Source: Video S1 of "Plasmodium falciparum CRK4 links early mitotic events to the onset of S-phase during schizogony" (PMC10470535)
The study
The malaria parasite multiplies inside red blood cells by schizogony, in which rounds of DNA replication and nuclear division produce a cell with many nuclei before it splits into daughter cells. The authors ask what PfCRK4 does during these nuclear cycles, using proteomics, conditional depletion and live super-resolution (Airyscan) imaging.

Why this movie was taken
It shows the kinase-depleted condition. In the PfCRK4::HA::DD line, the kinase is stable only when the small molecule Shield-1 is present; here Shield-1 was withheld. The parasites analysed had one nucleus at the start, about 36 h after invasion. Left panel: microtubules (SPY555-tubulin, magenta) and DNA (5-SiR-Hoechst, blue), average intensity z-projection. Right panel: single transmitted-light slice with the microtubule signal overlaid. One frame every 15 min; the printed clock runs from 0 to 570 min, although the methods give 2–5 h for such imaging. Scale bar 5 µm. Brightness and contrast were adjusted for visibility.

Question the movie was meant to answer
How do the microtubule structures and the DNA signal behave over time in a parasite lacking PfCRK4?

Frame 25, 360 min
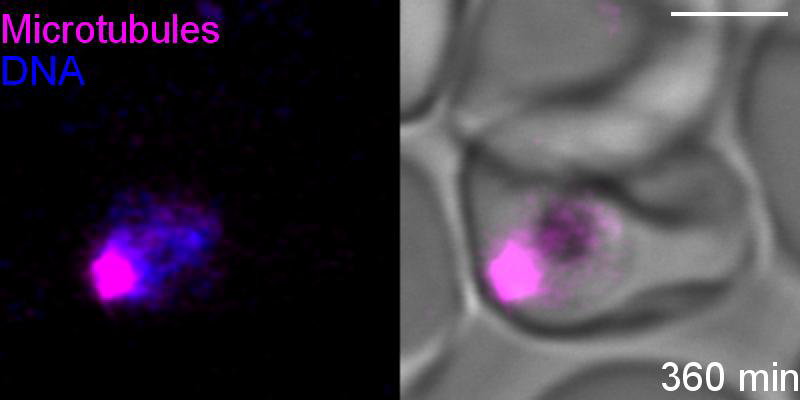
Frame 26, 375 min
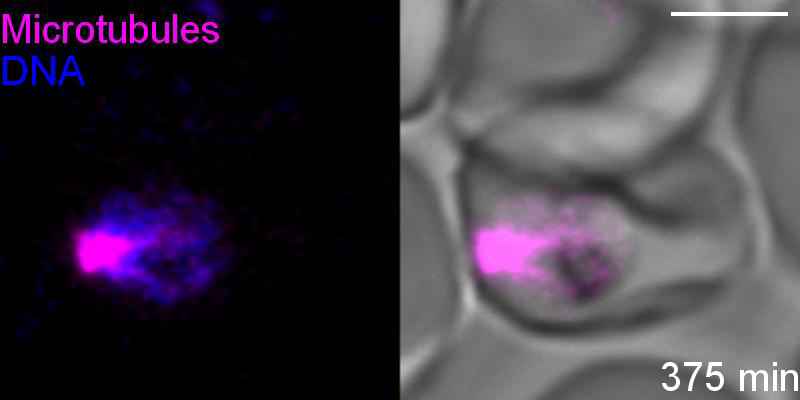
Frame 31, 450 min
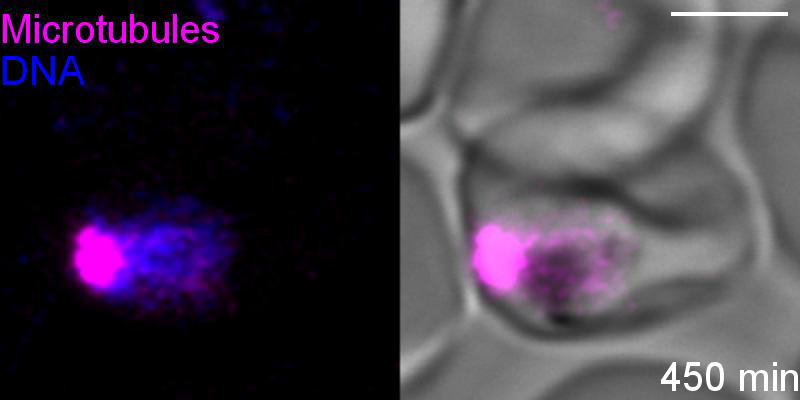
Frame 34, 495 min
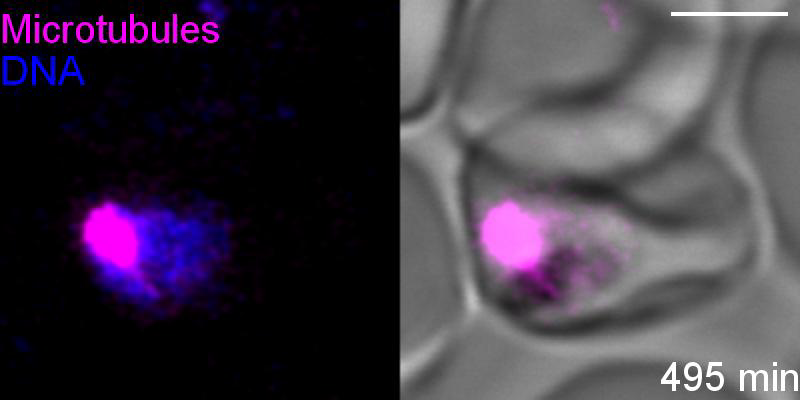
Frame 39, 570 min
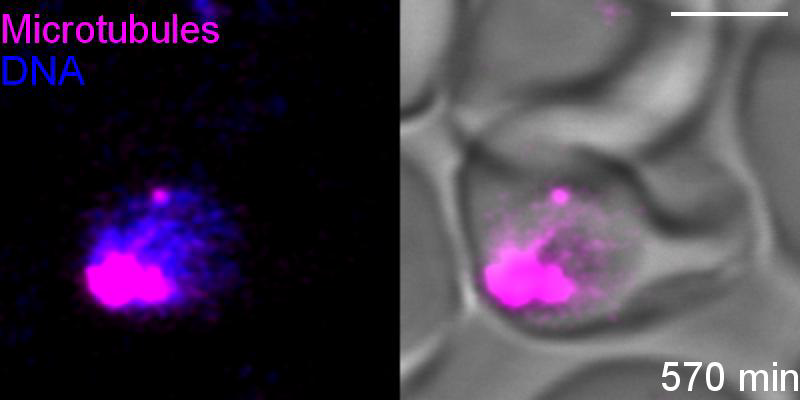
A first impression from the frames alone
The second tubulin focus seems to start by 510 min and stays put while the main mass moves. A faint smudge is already visible at 510 min, close to where the focus appears at 525 min; it is weak at 540 and bright at 570 min. It stays within roughly 0.5-1 µm while the main body moves by well over 1 µm between 540 and 570 min. That is not expected if both are fixed to one rigidly turning nucleus. It could be an independent late plaque moving along the envelope, a cytoplasmic nucleation site, or a spot tied to the parasite surface or vacuole membrane. Alternatively, the main body may have reshaped while the nucleus stayed still.

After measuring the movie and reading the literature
A second tubulin spot that moves independently
In the one malaria parasite filmed without the kinase PfCRK4, a small second tubulin spot is clear in the last four of 39 frames at the edge of the DNA and moves independently of the large microtubule mass, but it does not stay put, its earliest faint sighting is at noise level, and the movie cannot show what it is.

What the spot is cannot be tested here: there is no z information, centrin or envelope marker, and only one depleted cell. What can be tested is whether it exists and how it moves.

Without PfCRK4 this parasite keeps one growing microtubule mass for more than nine hours. A second focus is clear in 4 of 39 frames: contrast 60, 34, 117 and 119 at 525-570 min, against at most 23 for rim specks in frames 1-34. Frame 38, absent from the first reader's sheets, shows it bright. The 510 min smudge scores 23-24, no stronger than earlier noise, though 0.10 µm from the next frame's spot. It is a possible precursor only.

The focus does not stay put. It moves 1.19 and then 0.60 µm while the mass moves 0.06 and 0.12 µm; in the last interval the mass moves 1.34 µm and the spot 0.36 µm. Drift is about 0.2 µm or less. So in 3 of 4 intervals spot and mass do not behave as fixed points of one rigid body. Against this: frame 37 is dim, weaker than one earlier peak deeper in the DNA, so the 1.19 µm jump could join two specks, and in the last interval mass and host cell also reshape.

At 525-540 min the spot is 0.24-0.6 µm outside the DNA edge, at 555-570 min on that edge, always inside the tubulin haze. Unperturbed Video S3 also shows small brief specks away from nuclei, in at least 3 of 71 frames. I favour a mobile extranuclear speck (about 45%), against which stands the report that early schizonts lack ordinary cytoplasmic microtubules. A second centriolar plaque is the main rival (about 30%): plaques have a chromatin-free compartment, and in rescued Video S2 a second focus forms on DNA. A probe aggregate or a fragment remain possible. Whether loss of the kinase matters is untested.

The paper does not report the focus. Its legend says dynamic hemispindle-like structures, and Fig. 3 ends at 120 and about 250 min. Nearest known is live centrin duplication in normal cells; left as new is one late, independently moving spot of unknown nature in one depleted cell.

It is a lead: count late second foci in depleted cells with centrin and an envelope marker.

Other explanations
1. Second centriolar plaque or separated pole on the nuclear envelope, about 30%. For: ends on the DNA margin away from the mass, brightens, DNA signal reaches it at 38-39; a chromatin-free intranuclear compartment is known (PMC8473725), so the DNA gap does not exclude it. Against: outside DNA at first, no linking spindle resolved, no marker.
2. Dye-related aggregate or stabilised microtubules after about 10 h in a tubulin probe, about 12%. For: long exposure, growing saturated mass; paclitaxel gives extended microtubules outside DNA in Fig. S6B. Against: the probe is used for 13-21 h in dividing parasites. Untested here.
3. Fragment of the overgrown mass, about 10%. For: thresholded mass area grows from about 1.1 to 7.7 µm². Against: no bridge or budding; spot about 3 µm away.
4. Noise, drift, or two points on one rigidly turning nucleus, about 3%. Spot exceeds rim noise, motion exceeds drift, planar rotation does not fit; tilted 3D rotation plus reshaping is not fully excluded for 38→39.

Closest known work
Nearest opened: PMC8473725 (passages). Same: live SPY555-tubulin with a second pole; second centrin focus about 65 min after the first, then spindle elongation; chromatin-free compartment. Differs: normal cells, centrin-marked, no lone moving tubulin spot. Left as new: one late, independently moving second focus in one CRK4-depleted cell, of unknown nature.
PMC10470535 (opened): same movie, focus not mentioned.
PMC10180636 (passages): PfSlp knock-down gives excess nuclear microtubules, aberrant spindles, delayed extension; same overgrown mass, no moving second focus in passages read; states that no interphase- or astral-like cytoplasmic microtubules are seen in early schizonts, which counts against a cytoplasmic microtubule reading.
PMC10727503 (passages): outer plaque tethered to parasite plasma membrane, outer duplication precedes inner; fixed cells.
PMC11237077 (kinetochore disruption separates plaque and mitotic apparatus) and PMC11148040 (Toxoplasma Crk4 represses centrosome reduplication): abstracts only, not opened.

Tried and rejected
Start at 510 min: not established, contrast equals the earlier rim maximum. "Stays within 0.5-1 µm": rejected, 1.19 µm step at 36→37. Whole-field drift as cause: rejected. First automated peak search picked up printed labels; redone masked. Complete absence from controls: rejected, small specks occur in Video S3. The list in a check includes many edge-of-mass and haze hits, so it gives examples, not a rate. The B-R DNA sum rises about 2.4-fold, but display scaling, saturation and subtraction make it unfit to show replication; if real it would mean this cell is escaping its arrest, which weakens any claim about kinase loss.

